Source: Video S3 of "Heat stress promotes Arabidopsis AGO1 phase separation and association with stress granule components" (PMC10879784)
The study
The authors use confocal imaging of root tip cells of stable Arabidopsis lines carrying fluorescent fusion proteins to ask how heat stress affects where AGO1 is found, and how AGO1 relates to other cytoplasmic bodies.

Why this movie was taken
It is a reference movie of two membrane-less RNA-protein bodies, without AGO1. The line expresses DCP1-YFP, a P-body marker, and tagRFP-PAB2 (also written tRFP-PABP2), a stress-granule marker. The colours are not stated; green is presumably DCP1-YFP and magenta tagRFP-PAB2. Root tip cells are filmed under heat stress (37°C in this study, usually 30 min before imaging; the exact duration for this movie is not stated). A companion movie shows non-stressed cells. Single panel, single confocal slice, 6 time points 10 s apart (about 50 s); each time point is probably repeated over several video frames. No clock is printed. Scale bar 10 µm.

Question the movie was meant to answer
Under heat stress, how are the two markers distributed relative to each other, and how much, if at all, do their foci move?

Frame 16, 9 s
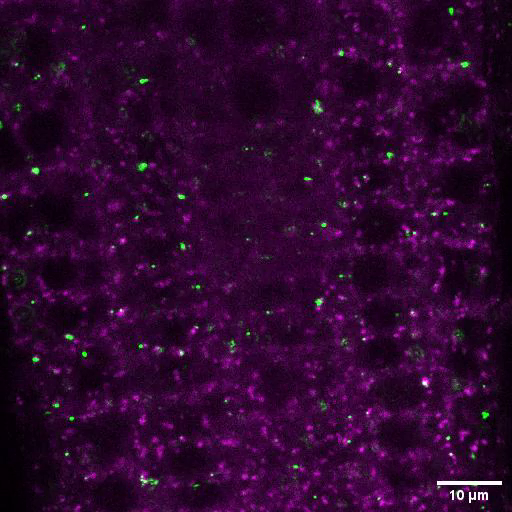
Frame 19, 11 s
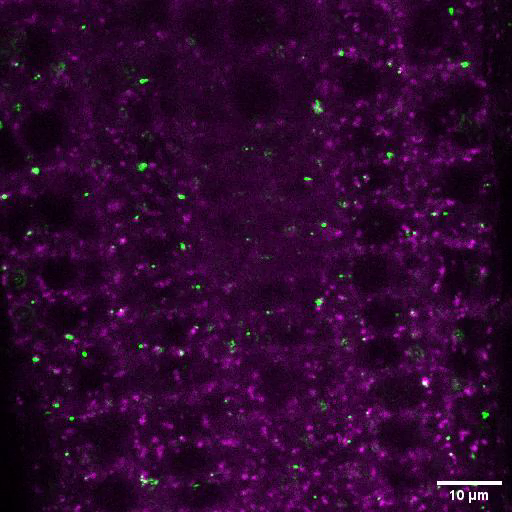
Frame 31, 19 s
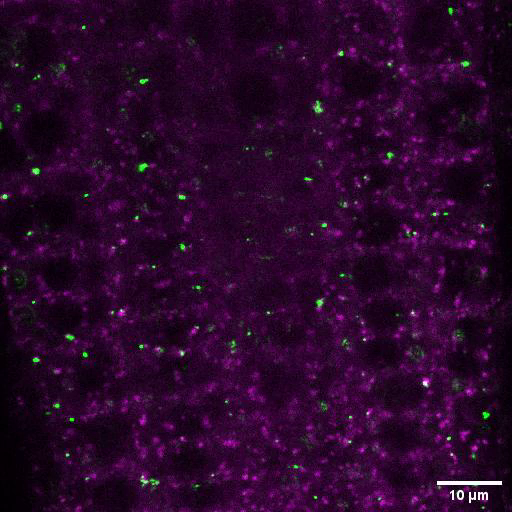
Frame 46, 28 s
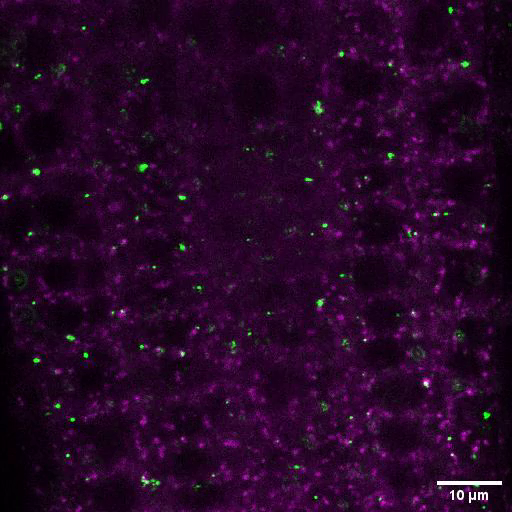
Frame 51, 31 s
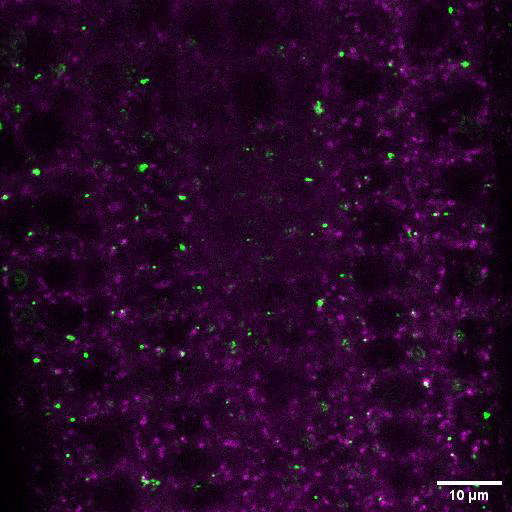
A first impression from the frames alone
A P-body parts from a PAB2-rich neighbour while almost everything around it is still. Seen: between the exposures at about 10 and 20 s, the DCP1 body shifts about 1 µm from its PAB2-rich partner and drops to roughly a third of its brightness. The partner stays, and the pair has not re-formed by 50 s. Most other P-bodies move only about 0.1 µm relative to neighbours over the film. Inference: one P-body escaped its cage, or a tether or contact was released, perhaps by a short motor-driven step. P-body–stress-granule association has been described elsewhere as stable once made (PMC12983270), so a reversible contact would matter. The dimming leaves open that one body left the slice and another entered.

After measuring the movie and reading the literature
A P-body brushes a stress-granule-like spot, then leaves
In one heat-stressed root, one P-body among about 130 comes near a stress-granule-like spot in a single image and is a micrometre away and dimmer in the next, most simply because it is one of very few still wandering in and out of the imaged slice.

Heat makes P-bodies in these root cells nearly stationary. Does one of them visibly break away from a stress granule? One event in one movie was offered, and one remains. The test that would give a rate, counting separating pairs, failed to find even this known case, so I give no rate. Depth and motor tests cannot be run on this single slice.

The movie contains six real exposures; the rest are repeats. At the reported place a bright DCP1 body is about 1 µm away from its earlier position in the third exposure, with 43% of its integrated signal. Its bright neighbour stays put, and among body-steps without movement only 1 of 593 falls below half brightness. Drift, bleaching and global focus change do not explain it.

The word "parts" is not earned. Centre separations were 0.85, 0.55, 1.51, 1.16 and 1.32 µm: the body approached, was nearest in one exposure, left and partly came back while fading. White overlap is no evidence of contact, since nearly every green body here has a raised magenta centre, probably from compression or bleed-through.

Stillness around it is real: the median step is about 0.06 µm per 10 s. I first counted one or two other large movers per interval; inspection showed that most were flicker inside clusters. That counts against calling the event commonplace. One other clear wanderer remains, at (484,388). It nearly disappears in one exposure and then is bright again, with no resolved PAB2 focus attached. So a moving body can dim and return without any parting. In the unstressed movie large steps are much commoner.

I think the body most likely wandered past a granule-rich spot and partly left the slice (about 65%). Replacement by another body (about 20%) and release of a true contact (about 12%) remain open. What is seen is two spots and their brightness; identity, contact and mechanism are inferred.

The paper already says that P-bodies become more static in heat and often lie near stress granules. Its figures for this line are stills (Fig. S2A); Figs 1–3 show other pairings. The nearest opened paper, the review cited for stable association, also says that transient associations occur, so the proposed conflict falls away. What is new is at most one ambiguous example.

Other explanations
1. Two different bodies, one leaving and a dimmer one arriving (about 20%). For: abrupt fall to 43%; only one slice. Against: a newly appearing spot lies within 1.2 µm of a bright body in 18 of 635 body-steps, so the coincidence is uncommon; that count itself contains mottled-spot flicker.
2. Release of a real contact or tether, or a motor-driven step (about 12%). For: nearest approach precedes a step far above the 0.06 µm median, and wanderers are scarce, so a coincidence with a partner is somewhat notable. Against: 0.55 µm between centres, once, in one slice, does not show contact; no sustained pair beforehand. Actin/myosin and depth tests cannot be run here.
3. Splitting or transfer of DCP1 to the partner (about 3%). Against: partner 812→912 while the body loses about 1000 units.
4. Drift, splice or bleaching as the cause of the step: rejected. Compression or bleed-through does spoil the overlap colour.

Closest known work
Nearest opened: PMC12983270, a review citing Hamada 2018 on heat-shocked Arabidopsis: SGs "remain stably attached" to P-bodies once associated, yet "transient associations between the two structures do occur". Same: transient SG–P-body association in heated Arabidopsis. Different: 35°C and early times are described; no single frame-by-frame parting is shown in what I read. Hamada 2018 itself was not found by search, so I could not check it. Left as new: at most one ambiguous example.
PMC8211916 (opened): review, SGs and P-bodies "transiently interact through a docking mechanism", animal-cell context.
PMC7570210 (opened): review; actin and myosin in plant granule movement.
PMC8153422 (opened): myosin XI-driven P-body movement in leaf cells, tracked every 1.29–1.6 s; no SG partner.
PMC10978804 (opened): human-cell docking fraction and DDX6.
PMC13284301 (opened): heat-induced P-bodies and SGs adjacent in root cells, static super-resolution.

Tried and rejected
Greedy and one-to-one linking both joined the body to the partner's own green spot, so the event was measured by direct fit. Linking counts of movers were rejected as mostly cluster flicker after the gallery. The pair-separation count failed its positive control at every setting tried and is not used. A shuffled proximity test (78–81% of green bodies with a magenta peak within 0.3 µm against 3–4% by chance) was rejected as evidence of contact because of colour bleed. Drift, bleaching, focus and repeated frames were checked and do not explain the step.

